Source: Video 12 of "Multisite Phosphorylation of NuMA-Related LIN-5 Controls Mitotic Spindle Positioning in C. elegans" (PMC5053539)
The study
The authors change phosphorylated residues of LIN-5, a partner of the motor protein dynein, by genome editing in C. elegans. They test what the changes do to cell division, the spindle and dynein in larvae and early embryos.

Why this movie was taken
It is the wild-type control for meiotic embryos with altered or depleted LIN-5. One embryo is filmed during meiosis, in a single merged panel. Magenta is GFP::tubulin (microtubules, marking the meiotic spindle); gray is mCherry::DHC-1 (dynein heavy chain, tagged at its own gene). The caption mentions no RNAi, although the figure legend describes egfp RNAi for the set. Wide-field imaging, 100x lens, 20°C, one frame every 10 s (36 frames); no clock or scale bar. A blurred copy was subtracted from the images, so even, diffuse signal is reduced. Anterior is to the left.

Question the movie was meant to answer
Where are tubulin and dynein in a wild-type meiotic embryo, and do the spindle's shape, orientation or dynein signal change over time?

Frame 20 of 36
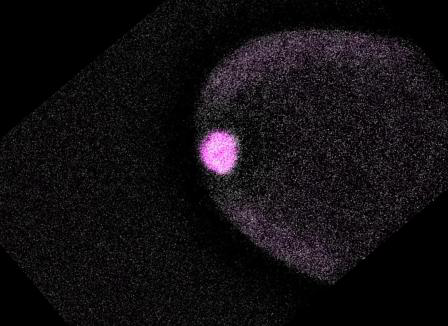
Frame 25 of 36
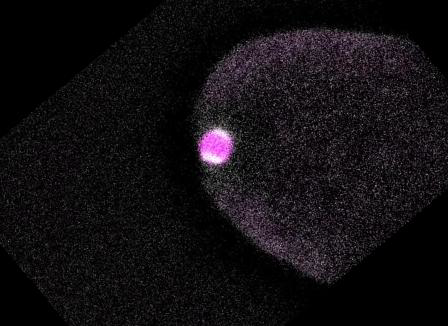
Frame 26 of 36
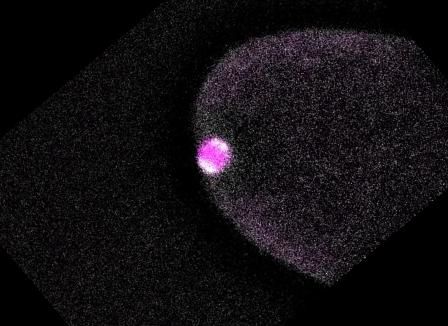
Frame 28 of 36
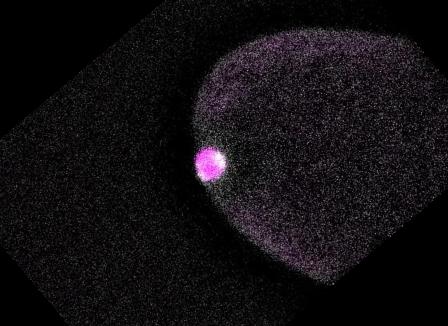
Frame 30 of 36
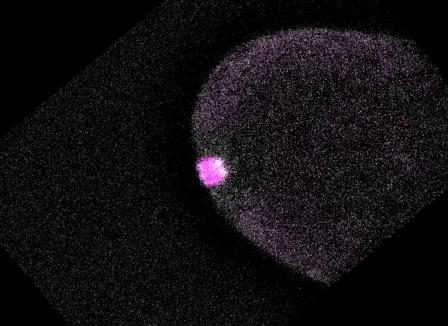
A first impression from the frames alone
Rotation and sliding are coupled in the sense of a body rolling along the cortex, opposite to the earlier slide-and-tilt coupling. Seen: from frame 25 the spindle turns one pole toward the cortex and travels along the cortex toward the side that pole came from. The turn and the travel have the directions expected if the spindle rolled on the cortex. By eye, the travel between frames 25 and 28 is roughly comparable to the arc swept by its edge. In frames 1-3 the sign was opposite: the spindle slid the same way, but its tilt followed the curved cortex. It had also drifted slightly the other way in frames 23-25, so the slide reverses about when the turn starts. After frame 28 it slides on with little turning, so rolling cannot explain all of the motion. Inference: during rotation the spindle side may grip the cortex, or the leading dynein-bearing pole may be pulled along and inward, giving both motions at once. A simple pivot on a fixed tether would not give this travel. The notes describe both motions but not the coupling.

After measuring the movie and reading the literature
Egg spindle slides while turning; rolling not shown
In one worm egg (1 of 1 that could be tested) the meiotic spindle slid about 3.5 micrometres along the cell edge around the time it turned end-on, in the net direction a rolling ball would move, but the sliding and turning did not keep step, so rolling is not shown.

What could not be tested comes first: only one wild-type embryo was filmed for these videos, so the coupling rests on 1 of 1 rotation; flow, depth and faster sampling are unavailable; and the step-by-step test of rolling came out against it.

As a C. elegans egg finishes meiosis, its small spindle, lying parallel to the anterior cortex, shortens, gathers dynein at its poles and turns end-on so that one chromosome set can be expelled. The first reader noticed that the spindle also moved sideways, as if rolling.

I measured this in the unprocessed tubulin and dynein movies of the same embryo. The turn is real: the dynein-marked axis goes from 85 degrees at frame 24 to 154 at frame 28. The travel is real: 24.5 pixels, roughly 3.5 micrometres, between frames 25 and 30, with embryo drift of about 1.5 pixels or less. It is about twice any earlier shift over the same time, and twice the largest in three lin-5-impaired embryos (22 against 7.5-12.6 pixels). The net direction is that of rolling.

Rolling without slip is not supported. The ratio of travel to rolled arc is compatible with one in some windows (24-28, 24-30, barely 25-28) but not in others (23-28, 25-30). The largest turn, frames 24-25, came while the spindle moved slightly the wrong way. Only 4 of 8 steps, or 6 of 8 by the dynein caps, have the rolling sign, and zero-lag correlation is absent or negative. Frame 26 dips in signal and sharpness, so motion out of focus may contribute.

One result speaks against treating the motions as independent: travel follows the turn by one frame (r=0.83 by dynein profile, 0.44 by caps). It is the best of several lags tried on eight steps, so it is a lead only. It would suit a pull on the leading pole, which also gives the rolling sign automatically. A fixed pivot on that pole is excluded, because the pole moved about 19 pixels.

The reader was right that earlier slides have the opposite sign (r=-0.57), but that tilt exceeds cortical curvature. Flow could not be measured.

The paper reports rotation in controls and shows two stills, no trajectory; S8 and S9 Figs show other stages. Nearest known work describes streaming and dynein-driven rotation in C. elegans, and mouse spindles travelling around the periphery without rotating. Best reading: ordinary rotation with a concurrent sideways displacement, cause untested; a common pull on the leading pole remains possible.

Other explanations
1. Leading pole pulled along and toward the cortex by dynein, giving both motions (about 28%). For: dynein sits on that pole, which reaches the cortex by about f26-27; it gives the rolling sign automatically; travel one frame after the turn (r=0.83/0.44, post hoc); the larger shift in the one embryo that makes dynein poles. Against: initial motion the wrong way; the trailing pole moves as far as the leading one (21 v 19 px, f24-28). Not excluded.

2. Gripped, no-slip rolling (about 8%). For: net sign; ratio interval includes 1 for 24-28, 25-28 (barely) and 24-30; centre of rotation near the cortex for 24-28. Against: interval excludes 1 for 23-28 and 25-30; wrong-way travel at the largest turn; no-slip requires zero delay, where r is 0.14 or lower.

3. Pivot on a fixed leading pole (under 3%). The reader's stated reason is wrong, since such a pivot would move the centre about one radius in the observed direction. Excluded because the leading cap itself moved 18-19 px.

4. Artefact. Stage drift excluded (at most about 1.5 px against 24). Not excluded: motion in z in single-plane wide-field. Frame 26 has a transient drop in tubulin signal (85 k, between 107 k and 91 k) and edge sharpness, so part of the f25-26 jump may be defocus or z motion. The lower dynein cap fades after f28, so late angles are less certain.

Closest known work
Nearest: PMC11288632 (opened, passages): C. elegans meiotic streaming and jostling; at anaphase the spindle rotates and one pole is moved toward the cortex by dynein; sperm contents move more than the spindle. Same organism and stage and both kinds of motion; it does not, in the passages read, relate slide direction to turn direction.

PMC5053539 (opened, source): this embryo; rotation and dynein at poles; travel along the cortex not described.

PMC8448345 (opened, passages): mouse meiosis II rotation from furrow contraction and cortical attraction; in Plk1-inhibited oocytes 10 of 35 spindles that failed to rotate travelled around the cell periphery. Tangential travel separable from rotation; different organism and mechanism.

Ellefson and McNally 2011 (dynein-dependent rotation) is cited; not found by search, not opened. PMC7571700 and PMC13692239: search results only.

Left as new: one trajectory in which a large sideways shift accompanies the turn, with the net rolling sign.

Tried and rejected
Flow by texture cross-correlation in S10 and S11: no reliable moving texture (interior best correlations about 0.08-0.09 with random shifts; tubulin patches peak near zero shift, probably static pattern); flow stays untested. Rigid-body centre of rotation: ranges from inside the spindle (23-27) through the cortex (24-28) to outside the embryo (25-28), so not diagnostic. Tubulin axis in anaphase: unusable once the spindle is nearly round or wider than long, so dynein poles were used. Angles in lin-5 movies: no dynein poles, and a second tubulin mass in S18 distorts axis and centroid. My first figure of 7-16 px shifts in those movies was not window-matched; it is replaced by 7.5-12.6 px per 4 steps. Lag search: one-frame delay r=0.83 in one angle measure and 0.44 in the other; reported but not accepted, as post hoc on 8 steps.

